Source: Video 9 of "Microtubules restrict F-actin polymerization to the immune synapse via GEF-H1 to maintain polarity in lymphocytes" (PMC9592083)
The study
The authors use microfluidic traps to bring single mouse B lymphoma cells (IIA1.6) into contact with oil droplets coated with F(ab')2 anti-mouse IgG, which binds the B cell receptor and acts as antigen. They film the cells in 3D by spinning disk confocal microscopy and perturb actin, microtubules and myosin II.

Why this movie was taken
It compares a control cell (left, DMSO) with a cell treated with 5 µM nocodazole, which depolymerizes microtubules, plus 20 µM para-nitroBlebbistatin, which inhibits myosin II (right, Noco+p-nBlebb). Drugs were added 1 h before and kept throughout. The cells express F-tractin-tdTomato, which labels F-actin; it is shown in inverted grey, so darker means more signal. The blue outline is the droplet. The first frame shows droplets without cells. The method states one stack every 30 s; the printed clock, apparently min:s, reaches 30:00. Scale bar probably 5 µm, as in the matching figure; not stated for the movie.

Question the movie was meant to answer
How do cell shape and F-actin distribution change over time after contact with the droplet in each condition?

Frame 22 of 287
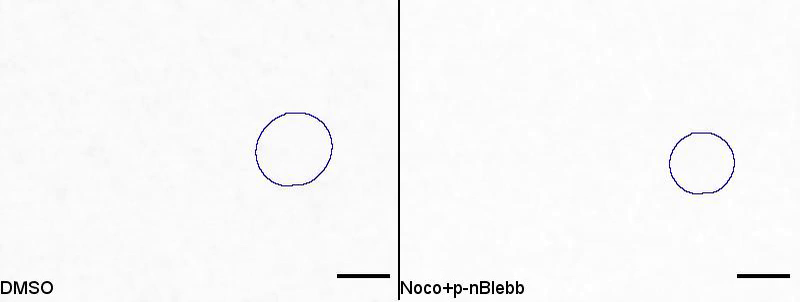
The system is a B lymphocyte about to meet antigen on a surface, but neither cell has arrived: each droplet stands alone, with no F-tractin-labelled cortex beside it. This is the state before contact, so B cell receptor signalling has nothing to show yet.

The droplet stands in for an antigen-presenting surface. Its F(ab')2 anti-IgG should crosslink receptors on the IIA1.6 cell and start an immune synapse. In B cells generally, receptor signalling drives Arp2/3-dependent actin polymerization at the contact, the membrane spreads over the antigen, and F-actin later clears from the synapse centre as the centrosome and lysosomes move toward it. Myosin II tenses the cortex, while microtubules position organelles and, in other cells, hold the RhoA activator GEF-H1 inactive.

Losing microtubules could therefore free GEF-H1 and raise RhoA-driven actin assembly and contractility. Pairing nocodazole with para-nitroBlebbistatin removes microtubules while blocking myosin II, so any shape change or actin build-up that needs motor contraction should be suppressed, whereas one driven by polymerization alone could persist. The DMSO cell provides the normal course. F-tractin will report where filaments gather, though not microtubules, myosin activity or RhoA directly.

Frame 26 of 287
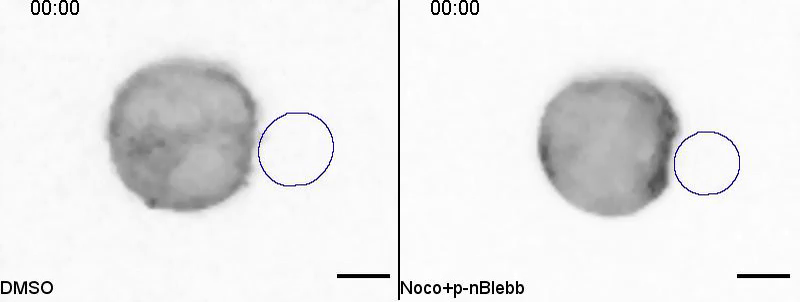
Both B cells have now reached their antigen droplets, at clock 00:00, so receptor engagement is only starting. Each cell is still nearly round, with little sign of membrane spreading around the droplet.

In the DMSO cell, F-tractin marks a thin, fairly even cortex with no clear build-up facing the droplet. A patchy F-actin pool lies away from the contact, beside paler regions, at least one of which is probably nucleus. The pool may be the centrosome-associated actin known in resting B cells, or cortical actin if this is a projection.

The treated cell already concentrates F-actin in a thick band facing the droplet, with a smaller patch on the opposite side. Early receptor-driven polymerization could explain the band, since Arp2/3 assembly needs no myosin II motor activity. But an hour of drug treatment may have left the cortex uneven before contact, as the opposite patch suggests. One starting frame per condition cannot separate these.

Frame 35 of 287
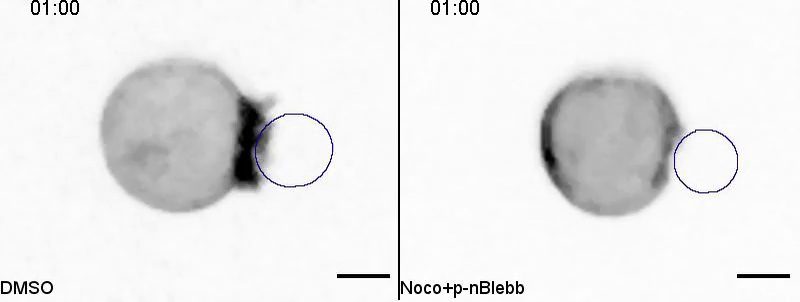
The control B cell has answered antigen within a minute: it builds a dense F-actin plate where it meets the droplet and begins to spread. F-tractin first rises there by 00:30, strongest on one side of the contact, then fills a thick collar by 01:00. A thin protrusion and a fainter actin fringe reach along the droplet, while the cell body stays round. Receptor crosslinking probably triggers local Arp2/3-driven polymerization that pushes membrane over the antigen. The rest of the cortex and the inner pool fade, perhaps because the synapse draws on shared actin, although movement of the pool out of view could contribute.

The treated cell builds no such plate. Its droplet-facing band strengthens slightly at 00:30, then drops below its starting level by 01:00 as the opposite patch grows into a strong crescent. This could be a brief receptor-driven rise that cannot be sustained, or cortical actin that was unstably polarized before contact. Without microtubules, freed GEF-H1 may be activating RhoA and formin-driven assembly away from antigen. In T cells, nocodazole alone activates RhoA and causes membrane blebbing (PMC2808253). This cell stays smooth, so para-nitroBlebbistatin is probably holding contraction down while actin assembly goes on.

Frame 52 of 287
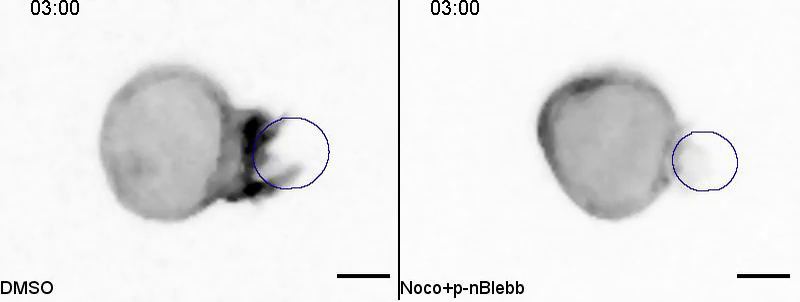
The control B cell now extends its synapse on a neck and starts to wrap the antigen. Between 01:00 and 03:00 its dense F-actin plate advances about 0.6 µm, while the front of the large pale region, probably the nucleus, moves about 1.2 µm back, so a neck of cytoplasm with much weaker F-actin opens from about 1.5 to 3.3 µm between them. The cell rear stays in place, so the front is being reshaped without the whole cell moving. Protrusions turn over quickly: one extends past the droplet by 02:00 and collapses by 02:30, and others lie along the droplet by 03:00. The plate also thins in the middle, leaving its strongest F-actin toward the edges. This could be early central clearance, with Arp2/3-driven growth concentrated at the rim, but it needs to persist.

The treated cell makes only small, faint protrusions at the droplet from 01:30, so it still responds weakly to contact. Its main F-actin crescent shifts from the rear to one flank by 02:00 and spreads back over the rear by 03:00, while the body tapers on the opposite side. Cortical actin therefore remains polarized away from antigen; excess RhoA-driven assembly, perhaps through formins, could sustain this without full myosin II activity.

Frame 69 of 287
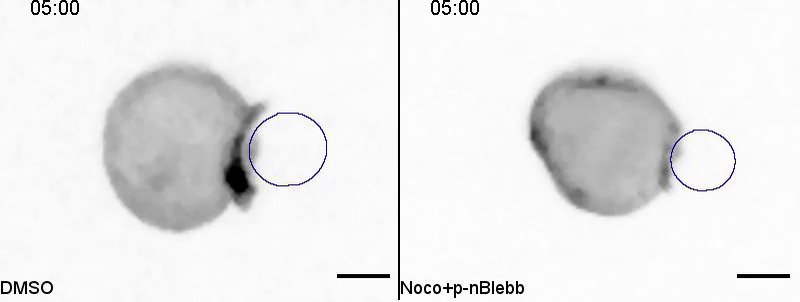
The control B cell ends its outward push by drawing the synapse back to the body and losing much of its actin. The neck persists until 04:30; then, within 30 s, the plate retreats about 1.5 µm while the pale region, probably nucleus, hardly moves, and F-actin above the cell's background falls by about half. By 05:00 the cell is compact, with a concave face matching the droplet's curve. Protrusions over the antigen, including a rounded, actin-poor one at 03:30, have withdrawn, leaving short lips at the edges. Myosin II contraction could pull the plate in, but the simultaneous loss of F-actin makes disassembly part of the change. F-actin stays thin at the synapse centre between denser edges, supporting early clearance, but by 05:00 one edge dominates, so the rim is not an even ring. The faint inner pool remains deep in the body; if it marks the centrosome, polarization has not occurred.

The treated cell extends one small, rounded protrusion at 03:30, gone by 04:00, then keeps modest F-actin patches at the contact edges. Synapse assembly is thus weak, not absent. Its distal crescent moves toward both flanks at 04:00, is strongest at the rear again by 04:30, and breaks into several patches by 05:00, so cortical actin remains mostly off-target, consistent with unrestrained RhoA activity but not proof of it.

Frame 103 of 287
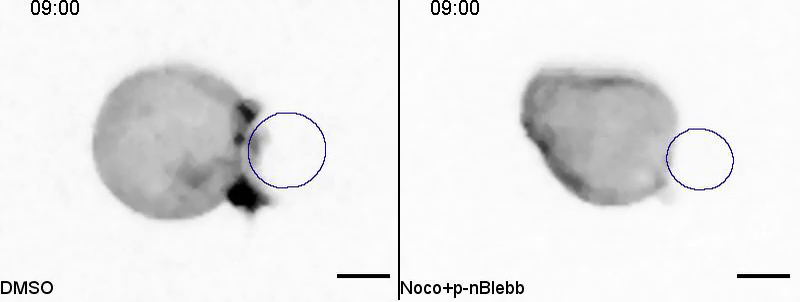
The control B cell now organizes its synapse into an actin-poor centre between two dense edges, the expected profile of a peripheral ring. The dominant edge at 05:00 gives way to denser F-actin on both sides by 07:00. The weaker centre persists to 09:00 with small remaining foci, supporting the clearance suspected earlier, though the edges stay unequal and keep changing, as expected if Arp2/3-driven assembly continues there. The inner F-actin pool, still deep at 05:00, moves toward the synapse from about 07:00 and lies close behind one edge by 09:00, with faint strands between them. This may follow the centrosome, but the link is weak: in B cells, centrosome-associated F-actin falls as the centrosome polarizes (PMC4802043). Actin around other organelles, or cortex seen in projection, could look the same.

The treated cell's contact patches come and go and are nearly lost by 09:00, leaving one faint protrusion. Its distal cortical F-actin shifts repeatedly between flanks while the rear becomes angular and bulges. Misplaced assembly, perhaps RhoA-driven, thus persists despite myosin II inhibition.

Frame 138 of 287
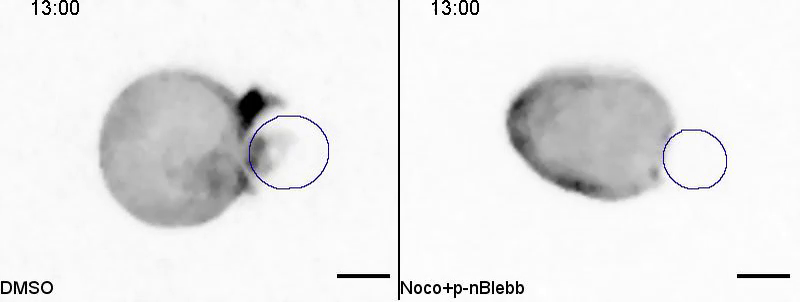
The control B cell now maintains its synapse by constant actin turnover instead of enlarging it. Its rim stays dense beside an actin-poor centre, where the small foci fade by 11:30, so central clearance is holding. The strong edge at 09:00 weakens by 10:00, and by 13:00 the opposite edge dominates and carries a short lip. Local bursts of Arp2/3-driven assembly, perhaps sharing limited actin, could explain this alternation. Faint F-actin also overlaps the droplet, probably thin membrane folds lying above or below it. The inner pool disperses at 12:00 but is again just behind the contact by 13:00, compatible with a centrosome held near the synapse.

The treated cell still lacks a stable synapse: its contact patches remain small and fleeting. Distal F-actin swings between flanks within a minute or two, and the angular rear relaxes into an oval. Such swings suggest excitable RhoA–actin activity without microtubule restraint, or residual myosin contraction; F-tractin cannot distinguish these.

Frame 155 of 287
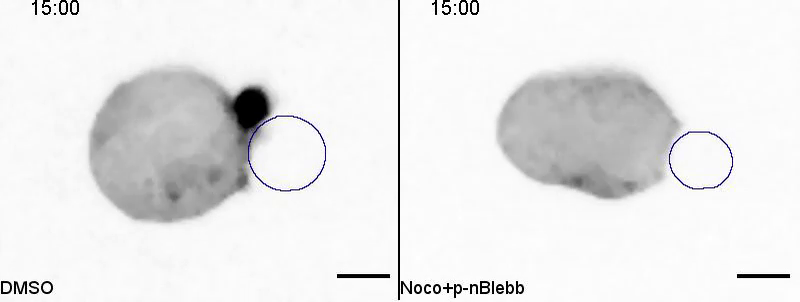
The control B cell now concentrates its synaptic actin growth at one edge, while the centre stays actin-poor. That edge sends a thin lip past the near side of the droplet by 14:00, which thickens at 14:30 and rounds up into a dense F-actin knob by 15:00. Arp2/3-driven polymerization probably pushed the lip out; loss of adhesion, membrane tension or myosin contraction could have folded it back. The opposite edge keeps only a small focus, and the folds over the droplet disappear. The inner pool breaks into scattered patches, some farther from the contact, so it remains a weak sign of where the centrosome lies.

The treated cell's rear F-actin cap of 13:30 opens by 14:00 into a belt: bands on both flanks are joined by a stripe across the visible face of the body, about 4 µm nearer the droplet, and the pole behind it thins. The belt fades in place at 14:30, leaving mainly one flank patch by 15:00 beside a shallow indentation. Such a front moving from the pole toward mid-body looks like a travelling cortical wave, consistent with excitable RhoA activity; a Rac- or Cdc42-driven branched-actin wave is also possible, since F-tractin does not identify the activator. Its contact foci at 13:30 vanish within 30 s, so no synapse is stabilized.

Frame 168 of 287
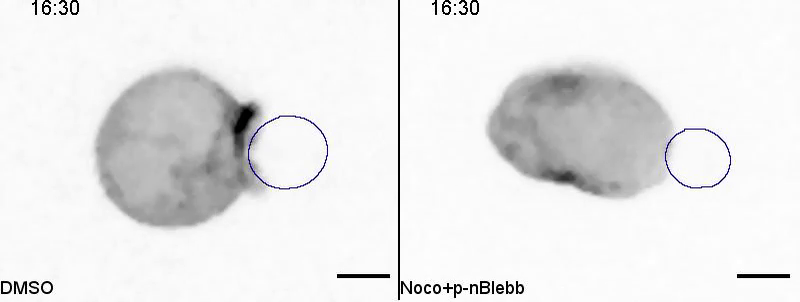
The control B cell now takes its F-actin-rich knob back into the synapse. The knob shrinks by 15:30, flattens by 16:00 and lies as a short plate along the same contact edge by 16:30. Filament disassembly probably frees actin for reuse, though myosin II or membrane tension may also pull the lip in. Foci appear along the contact and at the opposite edge at 16:00, then fade within 30 s, leaving a weaker band that reaches into the centre. Central clearance is therefore a shifting balance of assembly and loss, less settled than I suggested. Faint inner actin again extends close behind the contact.

The treated cell repeats its cortical wave: F-actin builds at the rear by 15:30, peaks at 16:00 in a tapered pole, then by 16:30 opens toward both flanks, with a fainter band across the body about 2 µm nearer the droplet; the densest flank patch lies at an indentation. This recurrence, about 2.5 min after the last rear cap, and its repeated direction from pole toward mid-body favour an excitable travelling wave, with RhoA a likely but untested driver and residual contraction possible. Its one tiny contact protrusion, at 15:30, does not last.

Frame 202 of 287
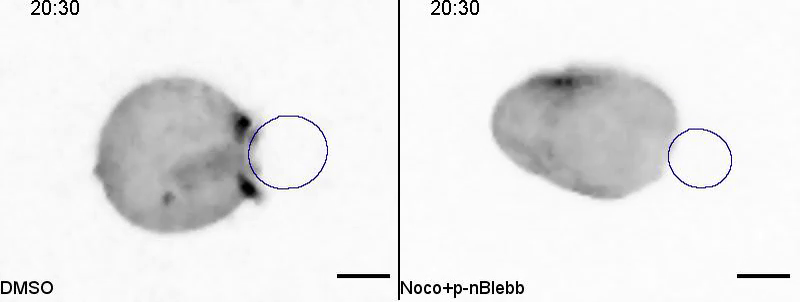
The control B cell now rebuilds a balanced synapse after its one-sided spell, with compact F-actin foci at both edges and an actin-poor centre by 20:30. The dominant edge weakens at 17:30 while the opposite edge sends out a lip; foci cross the centre at 18:30, then clear again by 19:00. Clearance is therefore repeatedly re-established, probably by Arp2/3-driven assembly at the rim and disassembly inside it. The inner pool persists and by 20:30 stretches toward the contact centre, which a docked centrosome could explain but does not require.

The treated cell probes antigen with a protrusion at 17:00, which shrinks to a contact focus by 17:30 and is nearly lost by 18:30. Its distal F-actin surges again, lining the rear at 18:30, condensing into a wedge at 19:00, then fading as a flank patch forms. This comes about 3 min after the last peak, favouring recurrent RhoA–actin excitation. The wedge sits slightly inside the cell edge, so cortex may be pulling inward through residual contractility, or the wave may be crossing the upper or lower face of the pole.

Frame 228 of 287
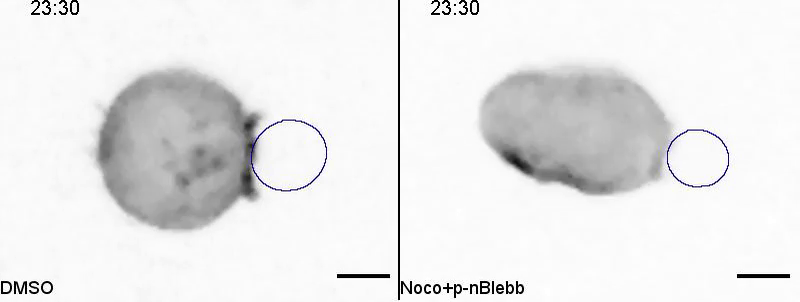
The control B cell holds its paired rim foci only briefly, then redistributes F-actin across the synapse. Both edges stay dense around a clear centre until 21:30; one fades by 22:30, the other by 23:00, and at 23:30 smaller foci line the whole contact, centre included. Clearance is thus again temporary, probably because Arp2/3-driven assembly restarts inside the rim as rim filaments disassemble. The inner pool changes from strand to loop to scattered patches but stays in the synaptic half, compatible with a centrosome kept nearby. A brief F-actin-rich protrusion at the rear at 22:00 shows that control assembly is strongly biased toward antigen, not exclusive to it.

The treated cell's distal F-actin now alternates between opposite flanks: it switches sides by 21:00, returns by 22:00, peaks at 22:30, and switches again by 23:30. This roughly 2-min cycle favours an excitable RhoA–actin oscillator, perhaps with the flanks competing for shared components. Indentations accompany the 22:30 and 23:30 peaks, strengthening the case for residual contractility. Only faint F-actin appears at the antigen contact.

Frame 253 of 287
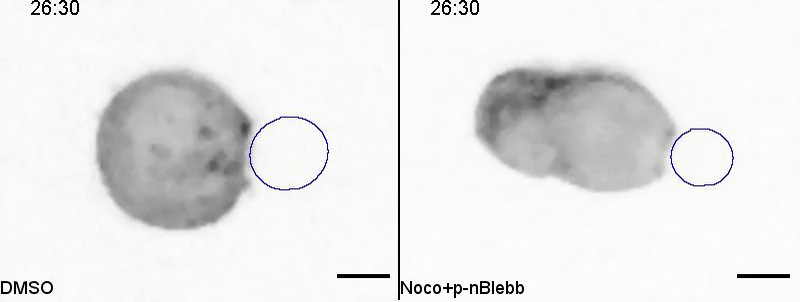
The control B cell is now letting its synaptic F-actin run down. Foci regroup near the contact centre at 24:30, return toward the edges by 25:30, then shrink to one edge focus by 26:30 as the lips withdraw. Filament loss probably outpaces Arp2/3-driven assembly, perhaps as receptor signalling wanes, although earlier lulls recovered. F-actin foci and a small protrusion at the rear at 25:00–25:30 suggest a weaker antigen bias. Inner patches stay just behind the contact, so organelle polarization could outlast the dense rim.

The treated cell's F-actin circulates through its distal half: it condenses on one flank at 24:00, appears on the other at 24:30, passes through the rear pole by 25:00 and reaches the first flank again by 25:30. The sequence then repeats, about 2 min per turn. I suggested alternating, competing flanks; a rotating cortical wave, probably RhoA–actin, fits better. A persistent waist where actin condenses suggests residual contractility. The contact gains only faint foci.

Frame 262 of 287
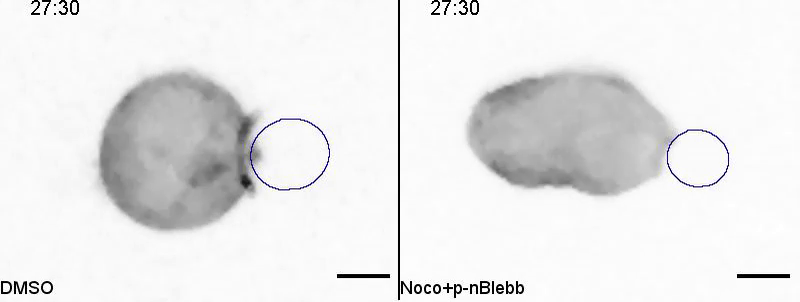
The control B cell rebuilds its synaptic rim within a minute, so the earlier run-down was another lull and not, as I suggested, a likely sign of waning receptor signalling. F-actin returns at both contact edges by 27:00, and by 27:30 both foci are denser and carry short lips, with weaker F-actin between them and a small focus just over the droplet, probably a membrane fold or protrusion. Renewed Arp2/3-driven assembly at the rim is the likely cause, implying that signalling continues. The scattered inner patches gather into one cluster close behind the contact, compatible with a docked centrosome.

The treated cell condenses F-actin intensely on one distal flank at 27:00, then loses much of it as a broad band forms on the opposite flank by 27:30. The rear pole stays weak, so a rotating RhoA–actin wave must have passed between time points; flank alternation remains possible. The waist relaxes on the fading side but persists opposite, consistent with local residual contractility. Faint contact foci disappear.

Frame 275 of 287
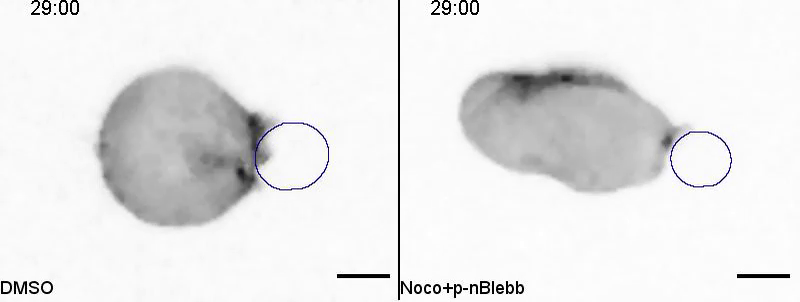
The treated B cell completes another cortical swing in about 2 min. F-actin condenses on one distal flank at 28:00, then weakens at 28:30 as a band rises on the other, which is intense by 29:00 while the first is nearly bare. The rear pole stays weak and both flanks briefly share signal, so flank alternation now fits at least as well as the rotating wave I favoured. A faint haze across the body leaves open a wave crossing its upper or lower face. RhoA–actin excitation with delayed inhibition could drive either. The waist is deepest beside dense F-actin and softens as it leaves, supporting local, probably residual, contractility. A compact focus and small protrusion form at antigen by 29:00, so receptor-driven assembly may still be possible.

The control B cell sustains its rim: one edge strengthens at 28:00 and extends a thin protrusion by 28:30, then both edges are dense at 29:00 as the body tapers toward the droplet. Inner F-actin reaches the contact, compatible with a docked centrosome.

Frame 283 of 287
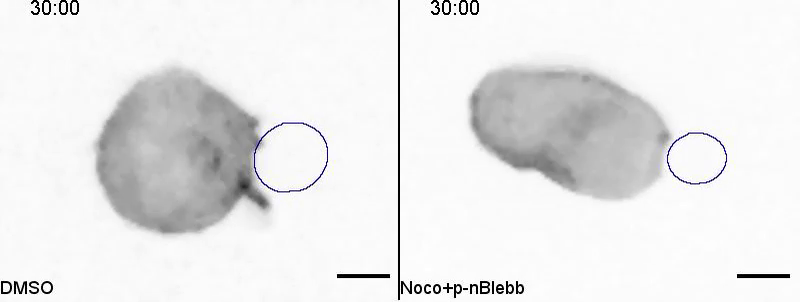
The treated B cell sends its cortical F-actin around the rear within a minute. The dense flank band of 29:00 splits at 29:30 into a remnant and a mottled patch over the rear pole, then builds on the opposite flank by 30:00, with a thin rim still lining the pole. This visible passage swings the balance back to a travelling wave over the flank alternation I favoured last time, probably RhoA–actin excitation; a new mid-body haze may be the wave on another face. The waist again lies beside dense F-actin, as expected of residual contractility. The antigen protrusion is gone by 29:30 and only a faint focus remains, so no synapse was consolidated.

The control B cell holds paired rim foci at 29:30, then loses most of one as the other extends a straight, F-actin-rich protrusion angled off the droplet, probably polymerization-driven. Inner F-actin stays close behind the contact. After 30 min its actin assembly remains largely antigen-directed, whereas the treated cell's is mostly misplaced despite myosin II inhibition, so full myosin activity seems dispensable for that misplacement.

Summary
B cell receptor engagement appears to direct actin assembly toward antigen, probably through Arp2/3. The control cell, nearly round at 00:00, built a dense F-actin plate at the droplet by 01:00 and extended it on a neck by 03:00. It then pulled the plate back about 1.5 µm between 04:30 and 05:00 while losing about half of its F-actin build-up. Afterwards it kept remodelling this synapse: dense edges flanked an actin-poor centre at 07:00–13:00, one edge formed a knob at 15:00, paired edges returned at 20:30, and a lull at 26:30 was followed by recovery at 27:00–27:30. Inner F-actin approached the contact from about 07:00 and mostly stayed in the synaptic half. It is weak evidence for the centrosome: another control cell in the study keeps such a pool far from its contact, and centrosomal F-actin normally falls during polarization (PMC4802043).

The treated cell had polarized F-actin at 00:00 but made only weak, short-lived contact foci and protrusions. Its F-actin moved around the distal cortex every 2–3 min while the body elongated from about 14 to 21 µm and formed a waist. Microtubule loss probably frees GEF-H1 to activate RhoA, driving assembly away from antigen even with myosin II inhibited. A nocodazole-only cell filmed in the same study blebs strongly, whereas this cell stays smooth, so blocking myosin II seems to suppress the blebbing but not the actin misplacement.

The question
The movie answers this clearly for these two cells, but only partly for the conditions. The control cell concentrates F-actin at the droplet within 01:00, protrudes until about 04:30 and becomes compact by 05:00. It then stays mostly round with changing synaptic edges (15:00, 26:30), tapering toward the droplet near the end (29:00–30:00). The treated cell forms no lasting synaptic rim; its F-actin stays mainly distal and mobile, while it changes from rounded (05:00) to oval (15:00) and waisted (26:30, 30:00). With one cell each and no single-drug panels, this movie alone cannot separate the two drugs' effects or test GEF-H1; the nocodazole-only comparison comes from a different cell. Central clearance needs a face-on view of the contact.

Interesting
1. The treated cell's F-actin recurs every 2–3 min. Earlier, a cap at the pole opens into a belt that moves toward mid-body (13:30–14:00, 16:00–16:30); later it alternates between flanks, sometimes through the rear (24:00–25:30, 29:00–30:00). In other cells, nocodazole-released GEF-H1 drives Rho activity pulses with myosin as negative feedback (PMC7710677), so persistence here with myosin's motor inhibited is informative; a Rac or Cdc42 wave is the alternative. I am confident of the recurrence, moderately of a wave. With only four to six time points per cycle, its direction of rotation is unsure. Faster 3D imaging with RhoA and Rac sensors, GEF-H1 knockdown and formin or Arp2/3 inhibition would test it.

2. A waist deepens beside dense F-actin despite para-nitroBlebbistatin (22:30, 24:00, 28:30) and softens, without always vanishing, when F-actin leaves. Residual myosin contractility, motor-independent actin tension or trap confinement could cause it. The lack of blebs argues against strong residual contraction. My confidence in the cause is low. Imaging myosin light chain, a drug dose series, ROCK inhibition and untrapped cells would distinguish these.

3. The control synapse repeatedly loses and rebuilds its edges, with intermittent central clearance (18:30–20:30, 23:30–27:30). Pulsed receptor signalling or competition for limited actin could explain this. I am confident of the turnover, not the cause. Imaging calcium and Arp2/3 with F-actin, plus acute Arp2/3 inhibition after synapse formation, would help.

